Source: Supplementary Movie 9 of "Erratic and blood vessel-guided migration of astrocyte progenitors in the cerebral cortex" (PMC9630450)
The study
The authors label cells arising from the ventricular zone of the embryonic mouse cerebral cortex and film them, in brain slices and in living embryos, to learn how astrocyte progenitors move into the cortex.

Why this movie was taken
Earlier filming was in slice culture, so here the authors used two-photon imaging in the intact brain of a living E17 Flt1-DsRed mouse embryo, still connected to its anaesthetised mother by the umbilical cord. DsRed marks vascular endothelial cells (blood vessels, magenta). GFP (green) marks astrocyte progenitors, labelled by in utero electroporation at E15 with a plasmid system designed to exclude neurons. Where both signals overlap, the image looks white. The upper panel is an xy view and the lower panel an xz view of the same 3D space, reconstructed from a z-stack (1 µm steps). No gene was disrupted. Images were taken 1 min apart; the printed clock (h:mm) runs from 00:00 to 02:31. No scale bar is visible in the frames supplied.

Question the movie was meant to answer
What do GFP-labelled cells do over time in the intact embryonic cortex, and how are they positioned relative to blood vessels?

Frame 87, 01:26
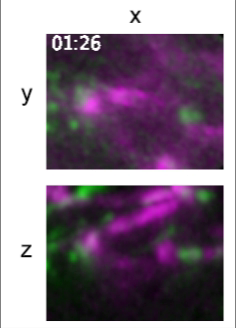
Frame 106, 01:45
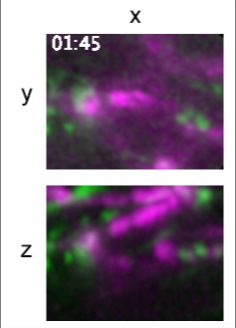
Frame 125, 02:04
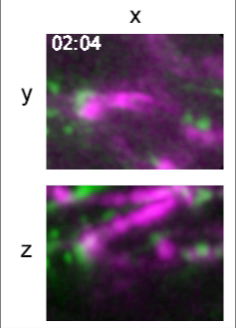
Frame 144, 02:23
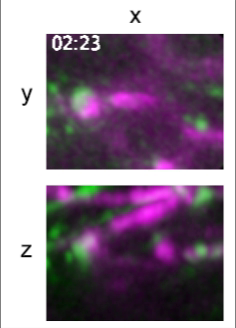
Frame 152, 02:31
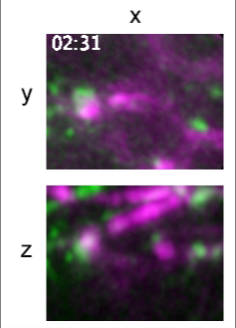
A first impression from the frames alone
The arrested progenitor resolves into two GFP bodies for most of an hour, then returns to one unequal body. Seen: the soma is crescent-shaped at frame 82 and notched by about frame 87. It forms two separated bodies in both views by frame 91, and these keep their spacing. Later one brightens while the other dims in place, looks linked near frame 144, and is no longer separate at frame 152. Inference: one cell may have a front body and a lagging lobe whose contents drain forward, or two GFP-rich parts may flank an unlabelled or out-of-focus zone. An unequal division with one daughter fading, or fragmentation of a damaged cell, remains possible. Splitting that lasts this long and then reverses does not fit simple cytokinesis.

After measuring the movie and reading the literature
Migrating brain cell becomes two-lobed, then one-sided
In one living mouse embryo, one labelled glial progenitor stops beside a blood vessel and within minutes looks like two similar blobs; over the next 50 minutes the rear blob fades while the front one brightens, which could be one cell shifting its contents but could equally be a breaking-up or dividing cell.

One cell, in one movie, becomes two-lobed and then one-sided; none of four other in vivo movies opened repeats it. The decisive tests (nuclear and membrane markers, raw-stack photometry) cannot be run on this file, so the cause is unproven.

What is seen is real. The cell passes one vessel and stops beside a bend in another. Between frames 84 and 91 its soma becomes notched, then two-lobed, in both xy and xz. Single-frame profiles show the valley falling to about half the weaker peak, in xy at frame 90 and in xz by frame 92; a dip persists in nearly every frame to about 141, though shallower later. The lobes start nearly equal, about 6 µm apart by the printed bar. The rear then loses about half its fitted GFP while the front gains 50-80%; the sum changes -4% in xy and +20% in xz. The rear peak creeps 3-4 pixels forward. In the last 6-8 frames xy shows no separate rear peak, while xz keeps a dim, deeper tail.

Artefact is unlikely: the soma crossed the later gap position intact, background there is flat, no splice is apparent and other GFP objects do not double. A DsRed strand in the gap is weakly suggested in xz only.

Signal trading between lobes favours, at about 40%, one dumbbell-shaped cell emptying rear into front. Several measurements go against it. GFP flux fell by half, and area by about a third, before the split, while a reference held steady. The xz sum rises, and other GFP and DsRed signals brighten late, so some front gain may be imaging. Fit crosstalk adds anticorrelation. Small lobes and an embryo near room temperature keep damage open; Movie 11's arrowed soma also dims and leaves remnants, although it may have moved. Division stays open too: the rear daughter could have dimmed or gone behind the other. The first reader's statement that reversal excludes cytokinesis is too strong, because projections cannot prove re-fusion. Movie 8's pair separates and stays apart; Movies 10 and 12 show nothing similar in sampled frames.

The paper does not report this. Fig. 4c jumps from 1:20 to 2:31, omitting the two-body period, and the text describes migration only. The nearest opened paper is a review of dilation in migrating neurons; progenitor division is the other familiar reading. What remains new is a single case without a proven cause.

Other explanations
1. Fragmentation or shrinkage of a damaged cell, about 27%. For: GFP and area fall before the split; small bodies; restrained embryo near room temperature; in Movie 11 GFP in a box at the soma drops from 103 to about 23 grey levels over f51-91 and small remnants remain, though that cell may have left the box. Against: the front body brightens and rounds, summed flux holds for nearly an hour, no further fragments. Needs a death marker: untested.
2. Division with one daughter dimming, going deeper or behind the other, about 23%. For: rounding, a stop, two near-equal bodies within minutes; a slice progenitor divides in the paper; PMC7027555 shows in utero chromatid separation within 5-10 min of metaphase; the rear peak ends deeper. Against: flux and area fall before the split, lobes do not grow, the lobes' signals trade, room temperature should slow mitosis (inference). In Movie 8, a pair of unestablished origin moves apart and stays apart. Needs a chromatin marker: untested.
3. Cell draped over a strand in the gap, about 7%. For: gap stays near x=143-145; xz DsRed is 84-90 in the gap against 68-77 at the lobes (f91-110), and was already higher there before arrival (80 against 61-63, f41-74). Against: no gap peak in xy.
4. Optical or display artefact, about 3%. Both views agree, the soma crossed x=144 undivided at f82-88, GFP background there is flat (31-34), no frame jump.

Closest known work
Nearest opened: PMC5532600 (passages read), a review of cytoplasmic dilation in the leading process followed by nuclear elongation and forward movement. Same: a swelling ahead of the soma that resolves forward. Differs: migrating neurons; its abstract says the structure is not found in other migrating cell types.
PMC9630450 (opened): the source. Same cell; reports migration only.
PMC7027555 (opened, passages): in utero two-photon H2B-EGFP mitoses of apical progenitors; bears on the division rival.
PMC3648797 (search result only, not opened): migrating oligodendrocyte progenitors swell before the soma moves.
Left as new: only a single described case of a transient two-lobed vessel-associated glial progenitor in vivo, cause unproven. Other searches gave nothing closer by title and opening; they were few and limited to open-access papers.

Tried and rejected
Static shadow or obstruction: background at the gap is flat and the soma crossed it undivided. DsRed strand in the gap: xz excess, partly present before arrival, no peak in xy; kept as a minor rival. Splice or duplicate: frame differences smooth over f80-152. General GFP bleaching: reference near 200. Whole-frame distortion: other GFP objects do not visibly double at f91. Positive control: the green-channel view shows the lasting pair in Movie 8; the automated peak finder there was confused by neighbouring GFP and is not relied on. Two-Gaussian fits before f90, xy f150-152 and xz f141-146 are unstable and not used for flux claims.

